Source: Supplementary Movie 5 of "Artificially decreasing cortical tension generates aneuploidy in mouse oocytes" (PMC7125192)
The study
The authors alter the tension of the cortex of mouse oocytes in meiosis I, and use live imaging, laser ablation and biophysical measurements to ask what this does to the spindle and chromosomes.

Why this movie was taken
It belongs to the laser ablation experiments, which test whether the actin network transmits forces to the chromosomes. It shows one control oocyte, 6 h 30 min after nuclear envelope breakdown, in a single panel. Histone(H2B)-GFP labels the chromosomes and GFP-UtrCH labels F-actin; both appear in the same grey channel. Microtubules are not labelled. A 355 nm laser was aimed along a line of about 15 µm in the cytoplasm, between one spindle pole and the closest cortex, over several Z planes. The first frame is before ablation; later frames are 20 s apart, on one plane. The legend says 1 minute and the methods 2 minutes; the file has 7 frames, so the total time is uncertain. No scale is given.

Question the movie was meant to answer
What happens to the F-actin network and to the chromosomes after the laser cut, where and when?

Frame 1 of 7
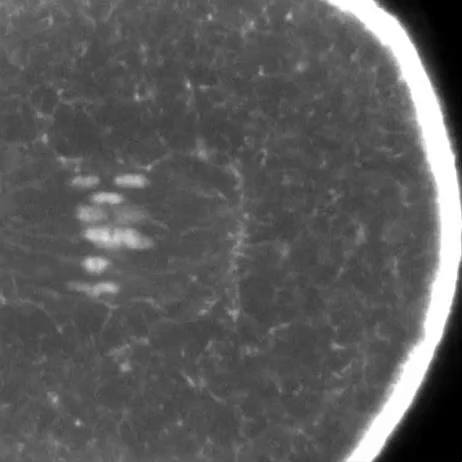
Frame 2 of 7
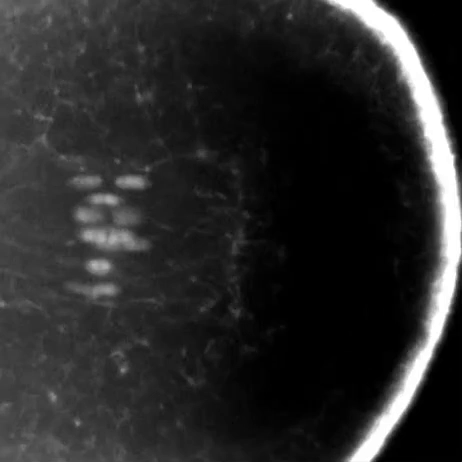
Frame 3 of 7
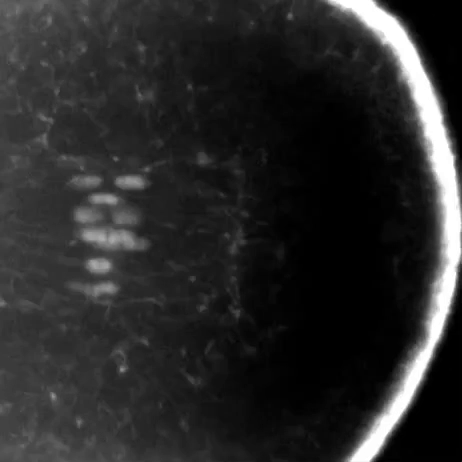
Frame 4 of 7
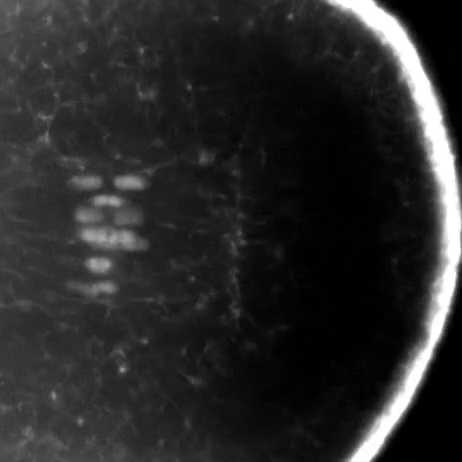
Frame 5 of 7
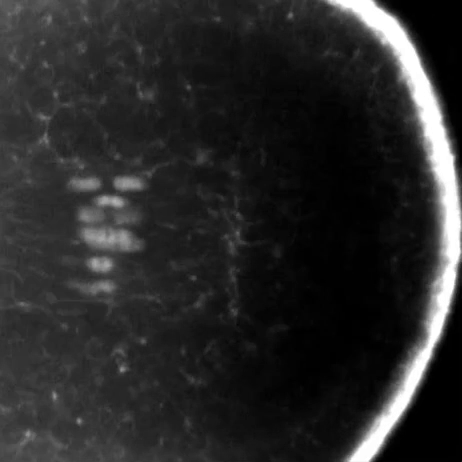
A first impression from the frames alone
A filament that nearly vanished at the cut reappears where a filament lay before it. Seen: a short UtrCH filament lies beyond the lower end of the cap in frame 1, is barely detectable in frames 2-3, and brightens as a thin line at nearly the same place and angle over frames 4-7. The notes traced a filament here only from after the cut. Inference: if it is the same filament, the actin survived and its bleached probe was replaced by intact probe, so this spot was bleached rather than severed. That would give a filament-by-filament test of cut versus bleach. Alternatives are regrowth from the same nucleation site or a focus change.

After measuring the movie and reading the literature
Actin filament beside laser cut dimmed, not destroyed
In one mouse oocyte, a short actin filament at the edge of the laser-darkened zone dimmed to roughly a third of its contrast but stayed in place, and 11 of 25 bright actin features in the darkest zone were found again at their old places, so darkness alone does not show that actin was destroyed.

What cannot be settled comes first. There is no bleach-only control, no second actin label, one plane and one oocyte, and no other movie opened shows F-actin. Cut and bleach are therefore separated here only by whether structures persist.

The authors aimed a UV laser between a spindle pole and the cortex and state that the F-actin network was cut. A wide dark zone follows. At its edge lies a short hook-shaped filament. It is present in 7 of 7 frames, its centroid always within 4 px of its pre-cut place, and its surroundings correlate with frame 1 at 0.67-0.78. It did not vanish: its excess falls from 29.4 to 10.9 grey levels against a null maximum of 3.0. Black clipping and compression make it look absent. It also turns from about 22 to 9 degrees.

The 'return' is weak. Its two peaks rise 1.49 and 1.35-fold from frames 2-3 to 6-7, but 3 and 5 of 41 least-bleached features rise as much. Arrival of fresh probe and ordinary focus or brightness fluctuation are about equally likely. Persistence, not recovery, is the sound part.

The filament is typical of its position. Retained brightness falls with local darkening, from 0.85 to 0.01. Scoring every bright pre-cut feature against templates of other features, 24 of 34 in the intermediate halo match their own old pattern in frames 5-7. In the darkest zone it is 11 of 25, where 1.2 are expected by chance and 23 of 41 is the rate in the least-bleached cytoplasm. The core was blank in frames 2-3, so this late pattern is not a compression ghost. Persistent, bleached actin is the simplest reading; it is inference.

Against a wider claim: 14 of 25 darkest features were not recovered, only 3 of 9 in the stripe x 325-355, and the deepest box test is weak (0.26 against 0.22). In the pole's rows the spindle side moves 7-8 px from the laser and the cortex side 3-4 px the same way, so stretch or a narrow cut may lie between. The filament is outside that stripe and cannot test it.

The paper does not report this. Supplementary Fig. 4C shows the dark zone without measurement, and the review file admits bleaching only of the EB3-GFP spindle pole. The principle is known: bleached cortex recovers in place while cut cortex moves apart (PMC5673306), and cut UtrCH networks in starfish oocytes recoil (PMC5788506). What remains is a useful caution from one oocyte, not a new mechanism.

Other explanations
1. Regrowth at the same nucleation site: 0.06. Against: never absent, same hook, no growth from one end. For: turns by about 13 deg after f4.
2. Focus or brightness fluctuation as the cause of the later RISE: 0.45, as likely as probe arrival. For: least-bleached features also fluctuate, 0.76 in f3 to 0.93 in f6, and 3-5 of 41 rise as much. As the cause of the initial DIMMING: 0.08; against, dimming is graded with local darkness.
3. Display or codec: explains the apparent vanishing (0.85). Raising contrast shows the filament in f2-3; black clipping and blocks hide it. Does not explain persistence.
4. Different filament by chance: 0.03.
5. Filament itself severed or partly lost: 0.08. Length estimate falls from 24-27 px (f1-4) to 20-22 px (f5-7); against, position and shape kept and both sides drift together.

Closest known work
Nearest: PMC5673306 (opened). Same logic: photobleached actin-EGFP cortex recovers homogeneously without displacement, whereas pulsed-laser cutting makes the cortex move apart. Differs: human cell cortex, separate bleach control, region level.
PMC5788506 (opened): UtrCH-labelled network in starfish oocytes cut in 3D recoils, and the cut then fills with F-actin. Same probe and method; a real gap.
PMC5490010 (opened): laser severing of actin cables with off-target control; actin FRAP half-time 4.6 s. Different probe and structure.
PMC4725770 and PMC8077531 (opened): GFP-UtrCH in mouse zygotes and oocytes; no such test in the passages found.
Left as new: feature-by-feature scoring of persistence inside an ablation-darkened zone of a mouse oocyte, n = 1.

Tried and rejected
Frame-1 codec ghost: rejected for the core, because f2-3 are blank there. Global drift: 1-2 px, too small. Fixed-mask box test in the core was ambiguous (0.31-0.37 against null max 0.21-0.35); full lag search with flip was clear for the core, upper and lower boxes but weak for the deepest box (0.26 against 0.22). Displacement search limited to 9 px saturated, repeated to 20 px. Withdrawn from my first draft: that unbleached features do not brighten late (they fluctuate); that 'much' of the dark zone persisted (now 11 of 25). A two-sided recoil gap was not found, but x 325-355 in the upper rows could not be traced. First run of the per-feature test gave no output. FRAP half-time not attempted because of black clipping.

